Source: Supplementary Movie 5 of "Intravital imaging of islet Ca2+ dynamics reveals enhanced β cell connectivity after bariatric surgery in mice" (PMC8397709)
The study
The authors transplant reporter pancreatic islets into the anterior chamber of the eye of mice on a high-fat, high-sucrose diet, then perform vertical sleeve gastrectomy (VSG) or sham surgery, and image the same islets repeatedly over the following weeks in the living, isoflurane-anaesthetised animal.

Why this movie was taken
It is one of the example recordings used to describe and categorise islet calcium activity. From the text and file order, it most likely shows an islet in a VSG-treated mouse 4 weeks after surgery; the animal and week are not printed in the frames. Beta cells of the donor islet (Ins1Cre:GCaMP6f) express the calcium sensor GCaMP6f (green, brighter when calcium rises). Single panel, spinning disk confocal, x20 water-dipping objective, acquired at 3 frames per second; the file has 92 frames, and whether every acquired frame is kept is not stated. Blood glucose was about 12.5 mmol/L. Focus was adjusted by hand to counteract movement. No scale bar or clock is visible in the frames supplied.

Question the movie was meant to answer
Does beta-cell calcium change over time in this islet, and if so where and over how much of the imaged plane?

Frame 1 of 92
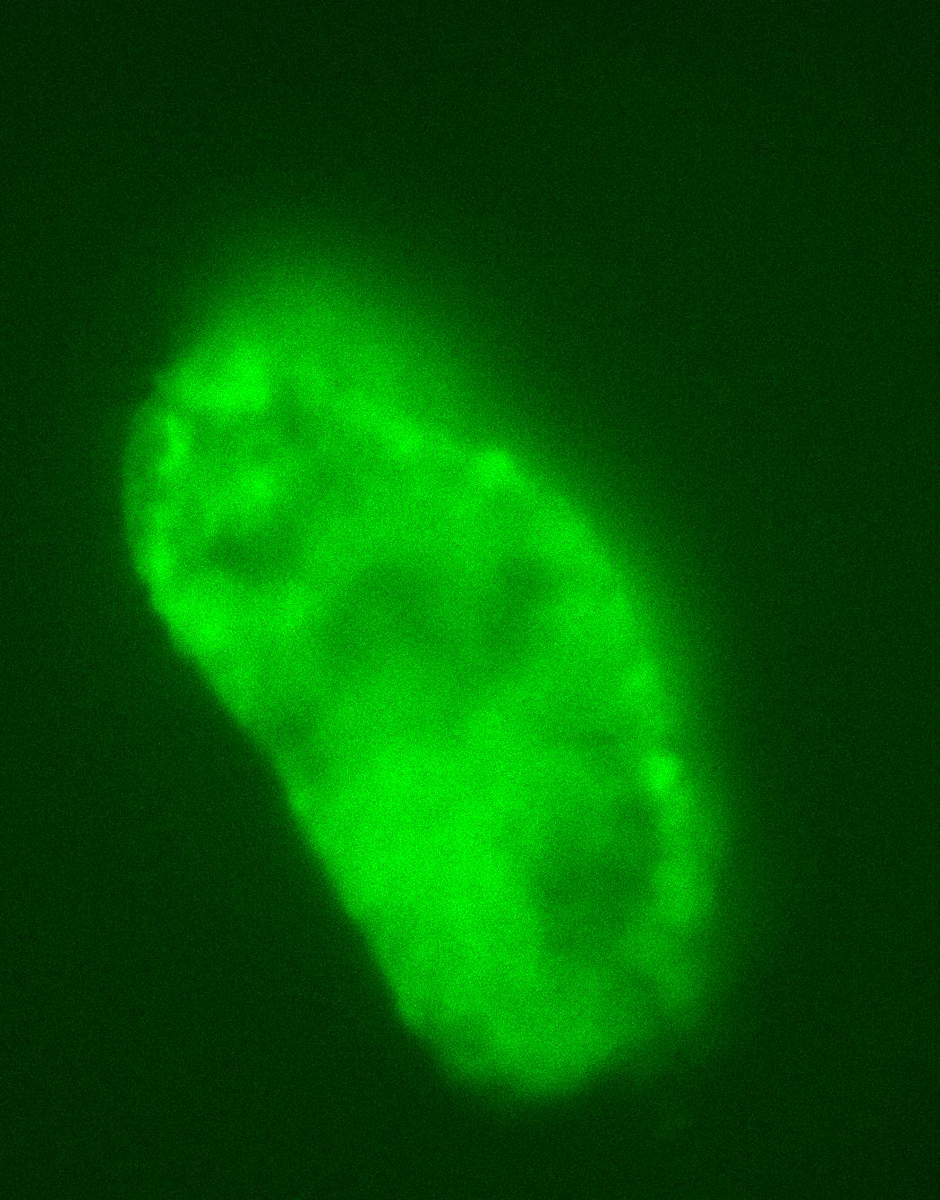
The donor islet survives in the mouse's eye as a compact, elongated organ of mostly beta cells, fed by the host circulation after the graft revascularises. In islets generally, glucose entering a beta cell is metabolised to ATP, which closes K-ATP channels, depolarises the membrane and opens voltage-gated calcium channels; the calcium entry triggers insulin exocytosis. Connexin-36 gap junctions pass depolarisation between neighbours, so calcium can rise in waves or near synchrony, or stay local if coupling or excitability is weak. GCaMP6f reports that calcium in beta cells only, and the recording asks how far any activity spreads in an animal probably studied four weeks after sleeve gastrectomy.

At about 12.5 mmol/L, blood glucose is above the usual threshold for mouse beta-cell activation, so the cells should be able to fire. GCaMP6f already glows across nearly the whole section, strongest in a broad area of the tapering half and in small spots, probably single cells or clusters, along the rim and at the opposite end. Dimmer patches between them may be vessels, non-beta cells or beta cells with low calcium. One frame cannot separate raised calcium from uneven sensor expression or tissue depth; only change over time can.

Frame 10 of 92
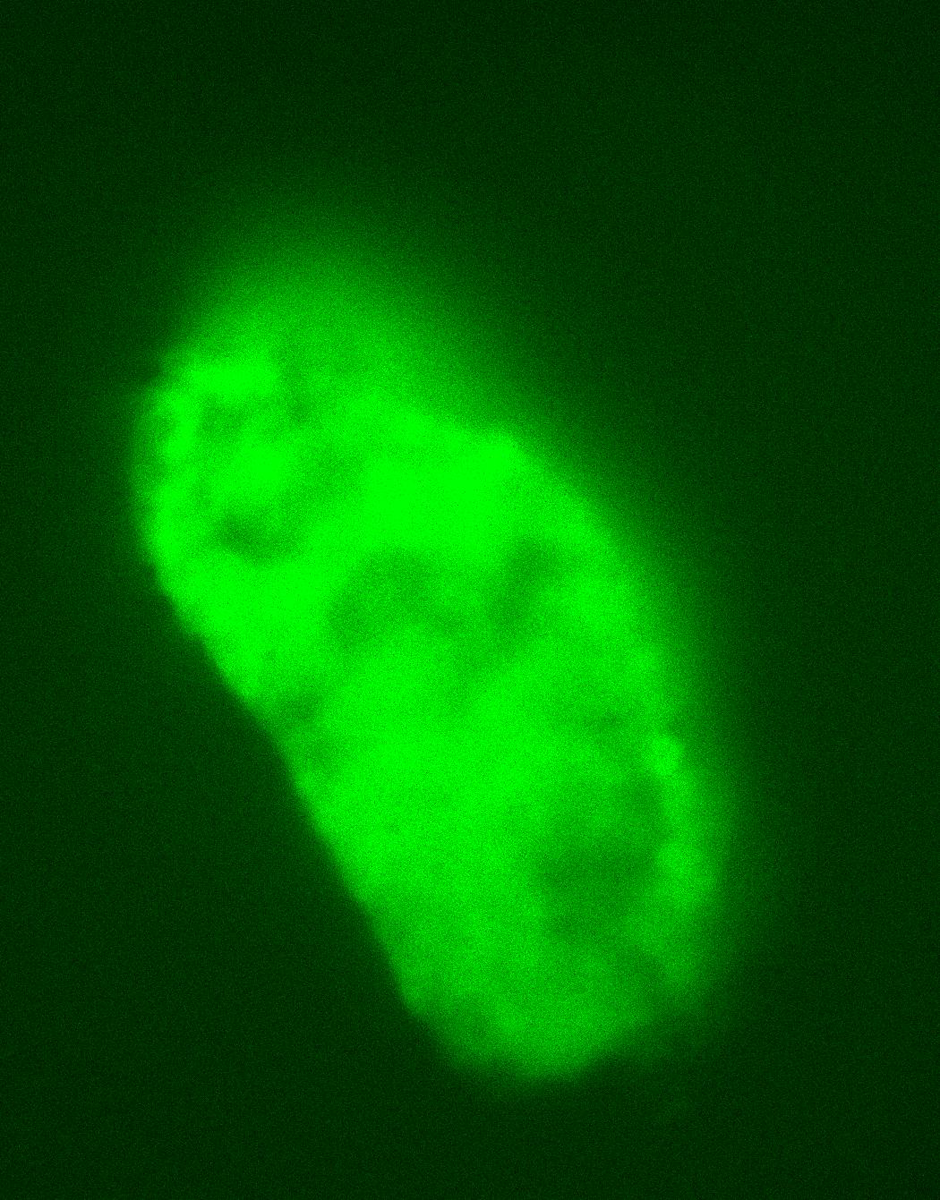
Beta cells in the broad half of the islet are raising their calcium, so the recording now shows real activity and not just uneven sensor expression. GCaMP6f climbs together in the blunt-end clusters (about 25%) and the adjoining flank (about 20%) within about 1.3 seconds, if no frames were dropped. The opposite shoulder starts roughly a second later, gains about 15%, and then a multicellular patch jumps by a further tenth between the last two frames. Focus is equally sharp on both sides of this jump, so movement is an unlikely cause. The brightest cells reach the display ceiling, which hides any further rise.

The cells probably fire as depolarisation opens their voltage-gated calcium channels, with gap junctions recruiting the shoulder after the blunt end and flank; separate groups reaching threshold independently remain possible. The core of the tapering half, already bright, changes by less than a tenth, perhaps because its cells were active before recording began. The dim patches stay dimmer than their neighbours but gain about as much in proportion. They may therefore hold active beta cells deeper down, or vessels and non-beta cells lit by scattered light.

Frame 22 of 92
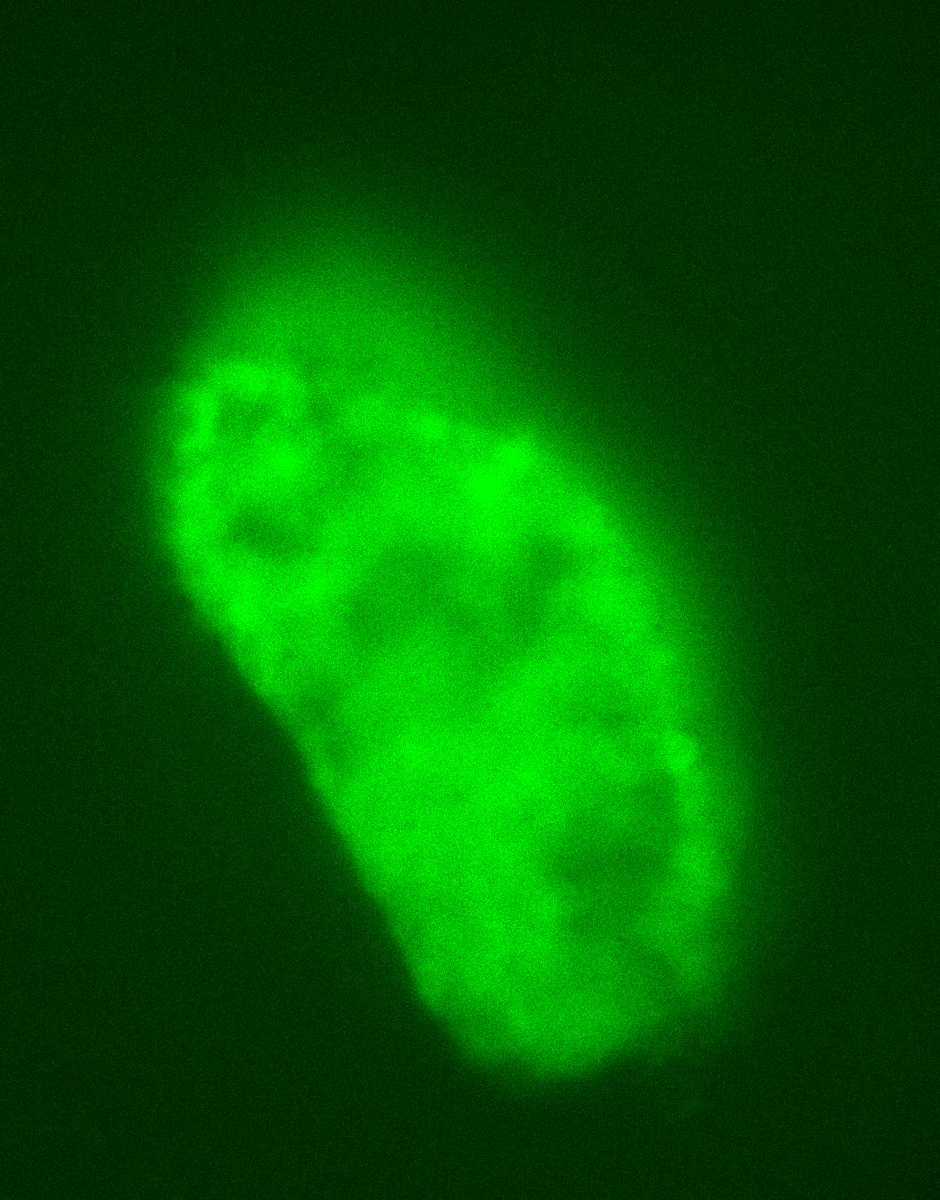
The beta cells now mostly hold the calcium they have gained. GCaMP6f in the blunt end, flank and shoulder stays about a fifth above its starting level for some 3 seconds, if no frames were dropped, while the tapering half also remains bright. The shoulder gives back only part of its jump, about 5% in one frame, and then stays above its earlier level. All three groups slip by 5–10% at the very end, when focus is lost and regained. The islet blurs briefly every four or five frames, as breathing would cause, so dips at those moments say little about calcium.

A plateau like this probably means that the cells keep firing while calcium entry is roughly balanced by pumping into the endoplasmic reticulum and out of the cell. The groups share the same raised state, which fits coupling across the plane, although a common glucose drive could also keep each group active on its own. The blunt-end cluster sits at the display ceiling, so whether it rises while the shoulder falls cannot be judged.

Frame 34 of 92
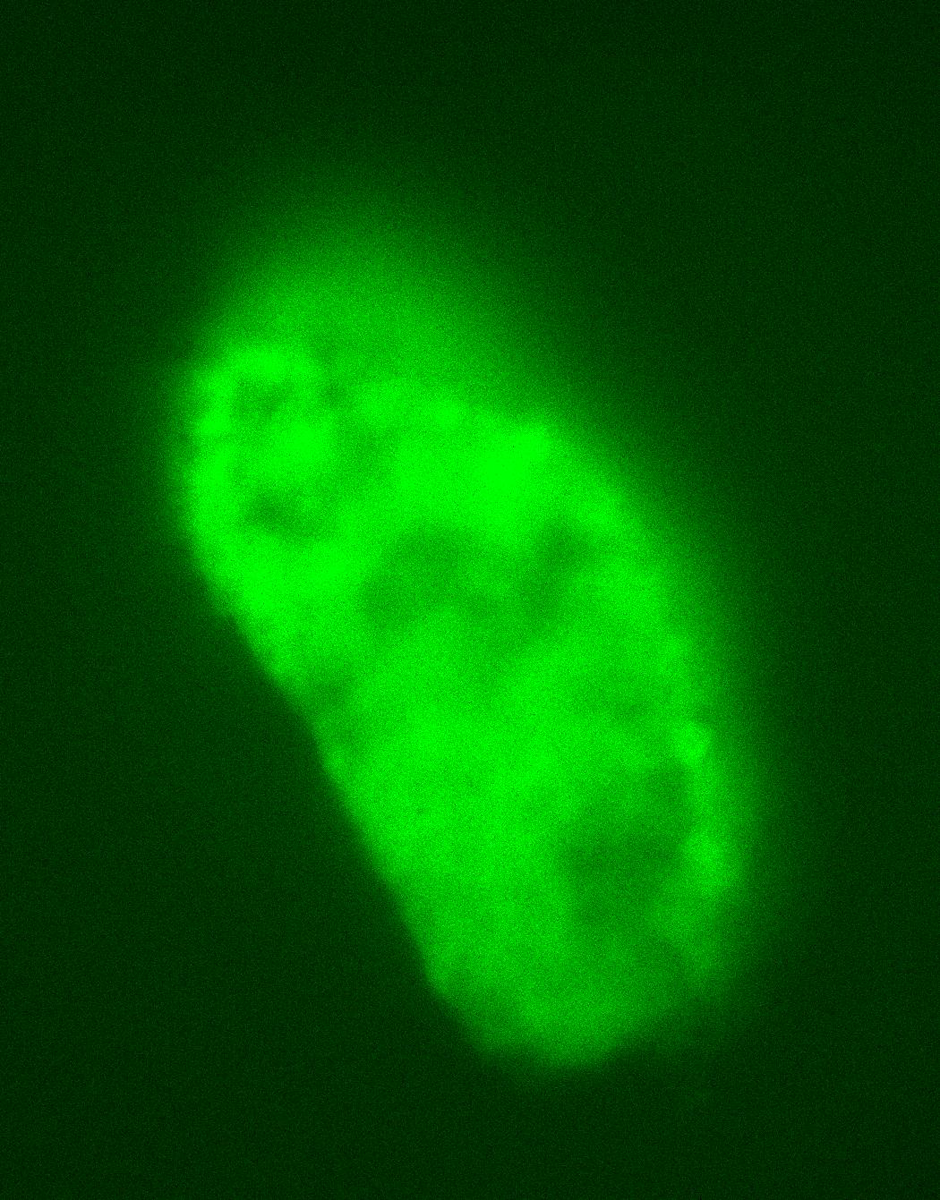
The beta cells stay on the calcium plateau, and brief local pulses ride on top of it. The blunt end fires first: GCaMP6f jumps by about a fifth along its rim for one frame while the centre of the tapering half dims slightly, and focus stays sharp, so movement is unlikely. The plane then dips by several percent, partly in a sharp frame, and rises together again within about a second, if no frames were dropped. The tapering half peaks one frame before the shoulder's broad patch, and by the end both the shoulder and the blunt end are still high.

The tapering half therefore takes part: its signal swings by nearly a tenth either side of its mean, as much as the shoulder's. Pulses this quick fit short bursts of electrical activity on a sustained depolarisation, with calcium channels opening and then closing as the membrane partly repolarises. Regions pulse sometimes alone and sometimes together, probably because gap-junction current between them is close to the strength needed to recruit a neighbour. One-frame leads are too short to fix a wave direction. The dim patches follow their surroundings weakly.

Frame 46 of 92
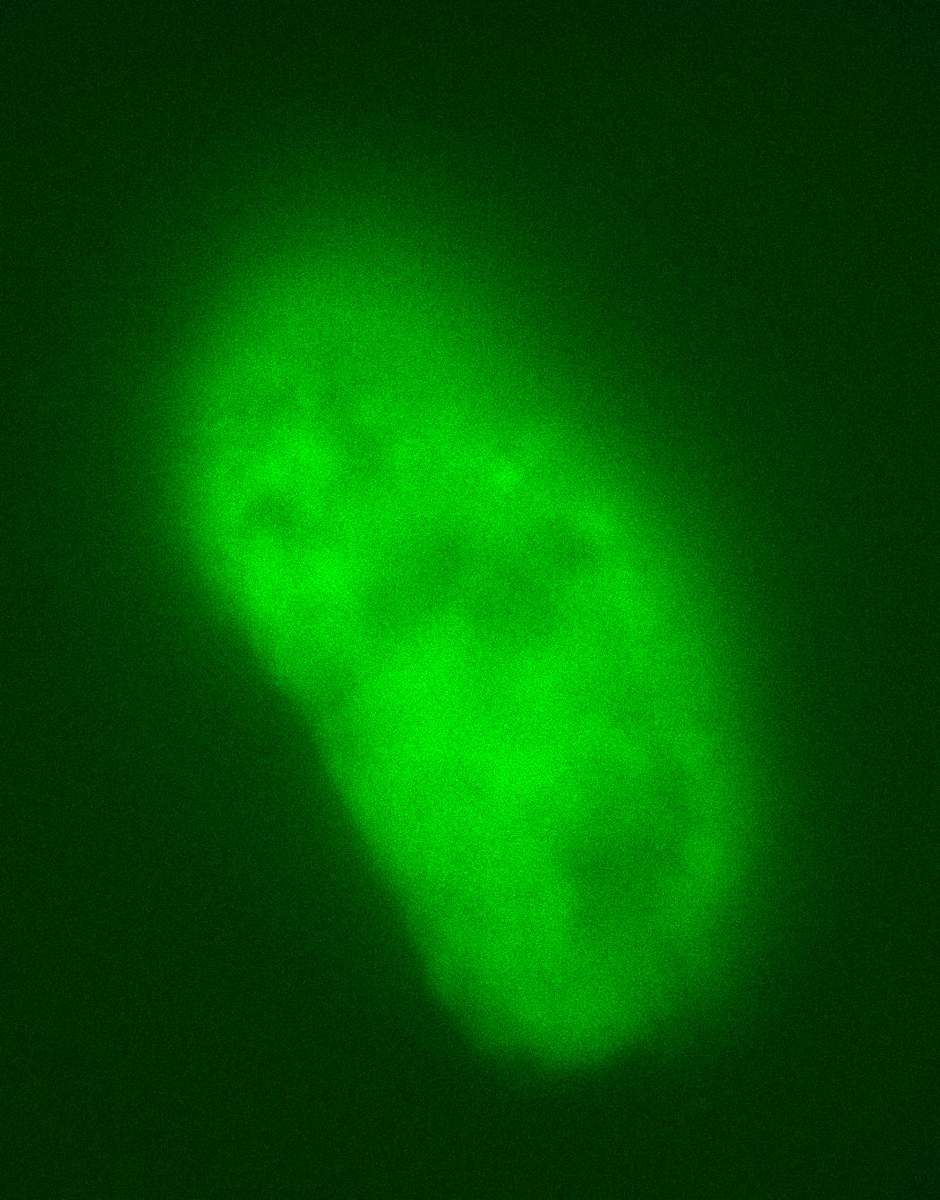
The shoulder beta cells let part of their calcium go, fire once more, and fall again. Their GCaMP6f drops by about an eighth over some 2 seconds, if no frames were dropped, leaving a few bright spots. It then jumps back by about 15% in one frame together with cells in the centre of the islet, and the tapering half peaks in the next frame. The pulse begins in a blurred frame, but blurring usually lowers the signal here, and the tapering half is still high when focus returns. A real burst that passes from the shoulder and centre into the tapering half is therefore likelier than movement.

The shoulder empties again over just over a second, while the adjoining flank stays close to its plateau. Recovery thus differs between groups, as expected if coupling does not lock the whole plane together. The slow declines probably reflect cells dropping out one after another while pumps clear calcium. The outer rim of the blunt end also dims, but its cells are sliding out of the focal plane, so this is not evidence of silencing; nor is the blurred final frame.

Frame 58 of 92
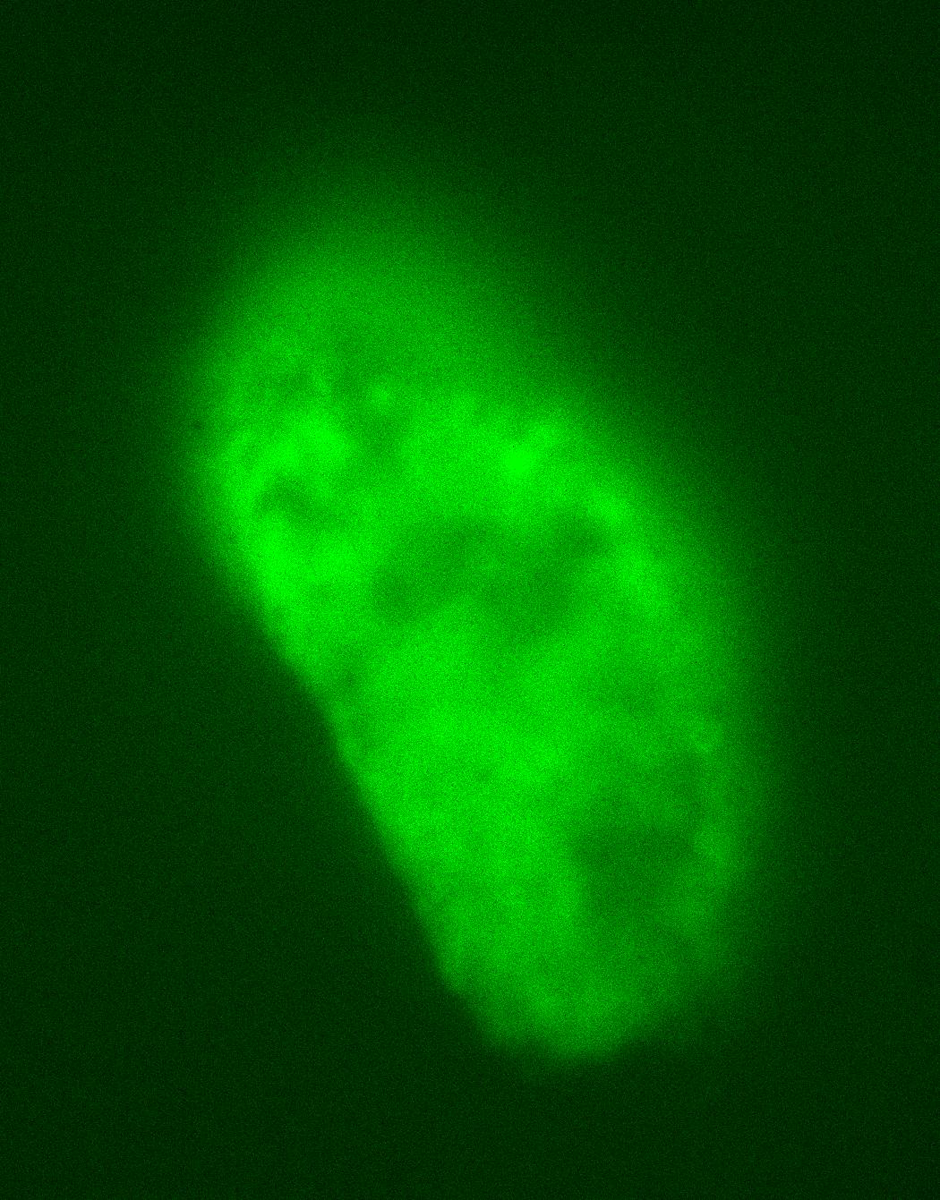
The beta cells fire in brief bursts whose extent changes from one to the next. An early one spreads through the tapering half and flank. The next lifts GCaMP6f by about a tenth across nearly the whole imaged plane, compared with the last sharp frame before it, so all regions can be active together. The shoulder stays high for one more frame, the rim beyond it along the tapering half peaks after that, and the shoulder then loses about a tenth within 0.7 seconds, if no frames were dropped. About as long afterwards the blunt end and adjoining flank fire strongly while the shoulder hardly changes, then fall back just as fast.

The burst that stays in the blunt end probably fails to spread because gap-junction current is too weak or because the shoulder cells, having just fired, are hard to excite. In islet slices, fast calcium oscillations are likewise more locally clustered than the slow ones beneath them (PMC8021717). By the end the rim of the tapering half on the shoulder side, with the dim patch beside it, has slipped by 10–20% and does not recover. Cells there may be starting to switch off, though slow drift in depth could contribute.

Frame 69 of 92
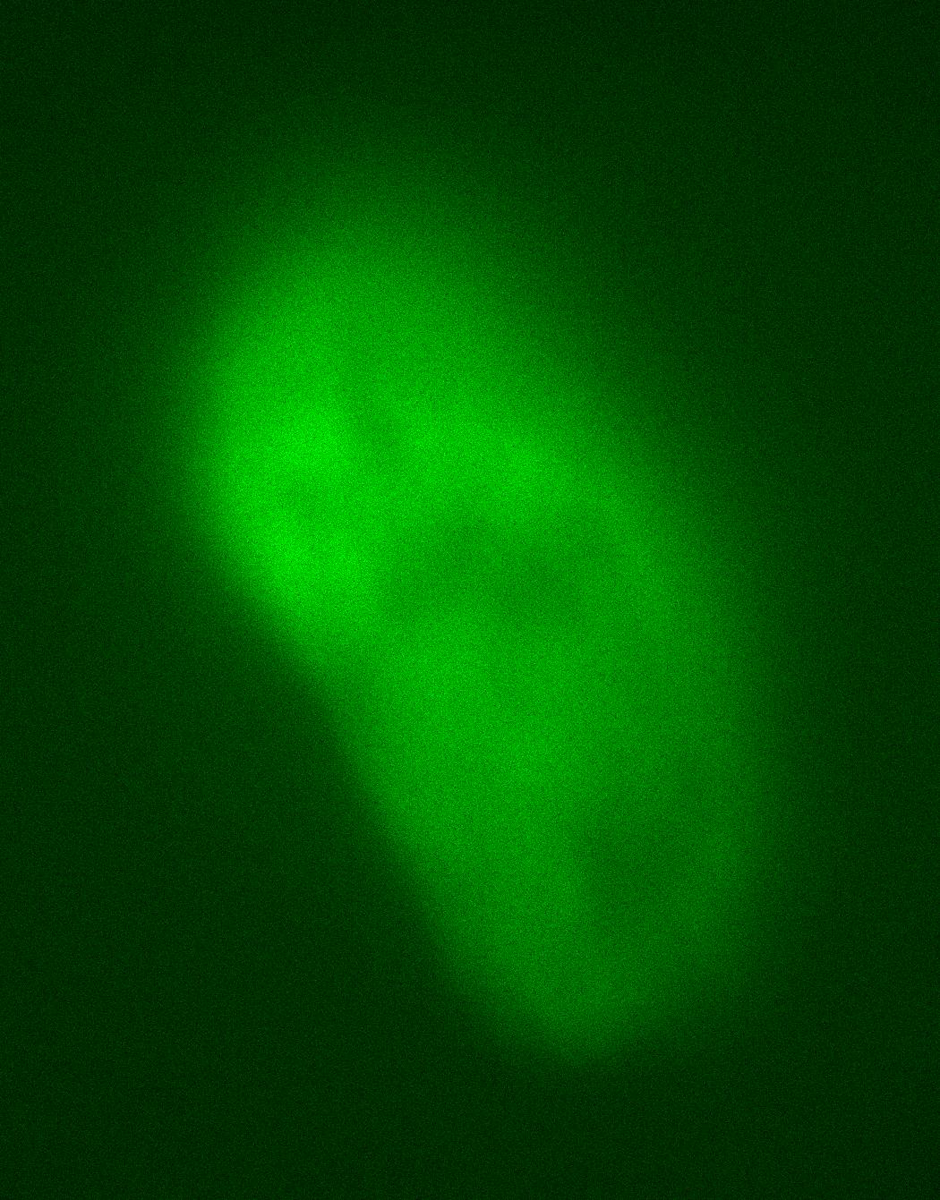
The beta cells of the tapering half now switch off while those of the blunt end stay active, so the calcium plateau is ending from one end of the islet. GCaMP6f first brightens briefly by about a tenth through the upper tapering half, though focus softens in that frame. It then falls steadily: over about 2.7 seconds, if no frames were dropped, the tapering half and its shoulder-side rim reach levels a third below their plateau. The rim and tip lead, the upper tapering half follows, and the shoulder, after one last small pulse alongside the blunt-end cluster, begins to drop too. The blunt end and flank keep pulsing near their plateau level.

The same cell pattern stays in focus during the fall, and the opposite end does not dim, so neither depth drift nor bleaching explains it. Probably, potassium currents repolarise the tapering cells first and, through gap junctions, pull their neighbours down in turn, while pumps clear the calcium. In isolated islets, calcium waves also begin and end at the islet edge (PMC11820133). The central dim patches fall along with their surroundings. The final frame is blurred and adds nothing.

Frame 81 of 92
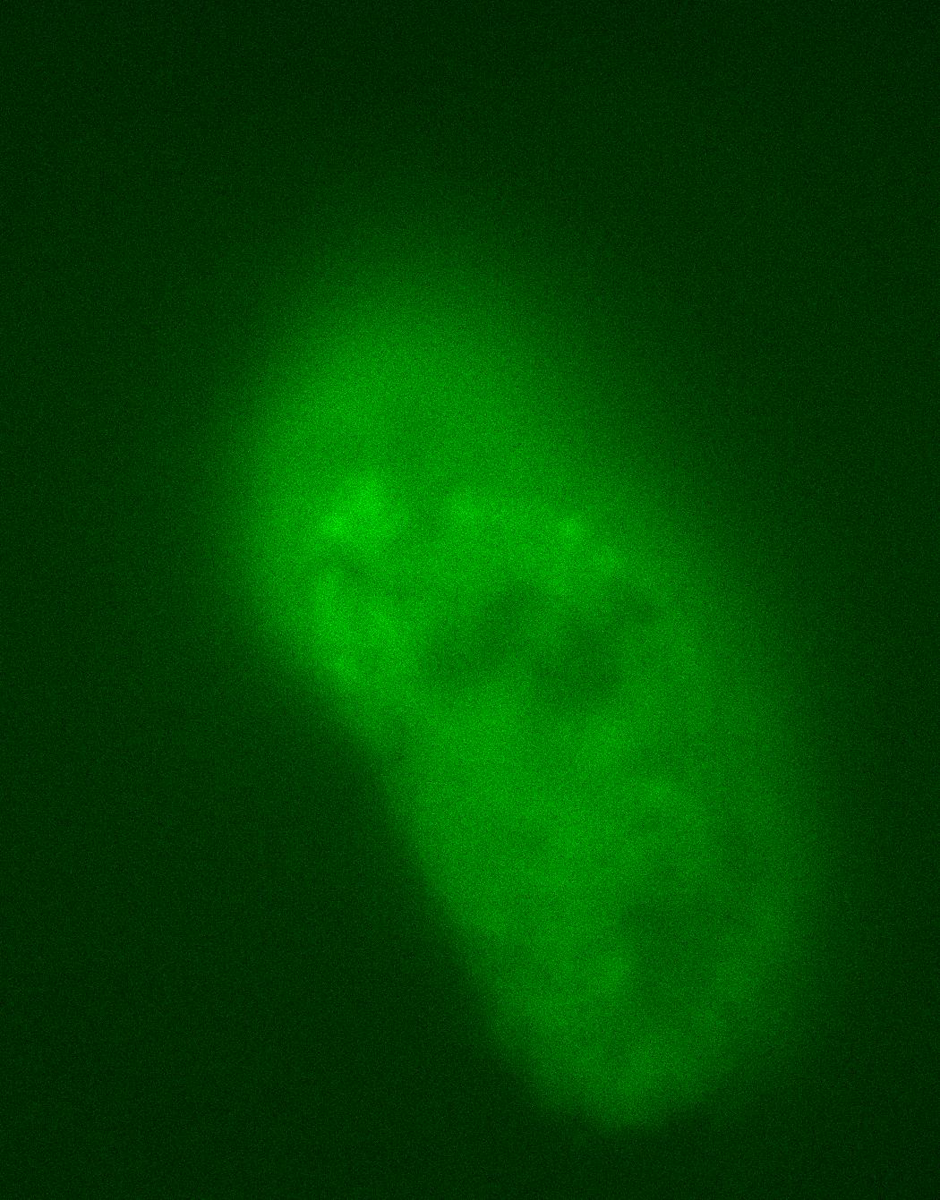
The beta cells of the blunt end, the last group still active, fire twice more and then switch off. The islet shifts and refocuses at a new depth at the start, so levels cannot be compared across that step, but the plane is then stable. Twice, about a second apart if no frames were dropped, GCaMP6f jumps by around a tenth or more in the cluster, the rim and the out-of-focus dome of the blunt end, while the tapering half, already low, stays almost flat. After the second pulse the cluster loses about a quarter of its signal within 0.7 seconds and keeps sliding; the flank and rim fall with it, and the shoulder continues down more gently.

Calcium activity has thus withdrawn to one end of the islet before stopping there. The dome falls with the in-focus cells, so the switch-off extends beyond the focal plane. Flicker disappears where calcium is low and persists where it is high, which suggests the brief pulses are bursts that need a depolarised plateau rather than movement. The cells probably repolarise and their calcium channels close, leaving the pumps to clear the cytosol.

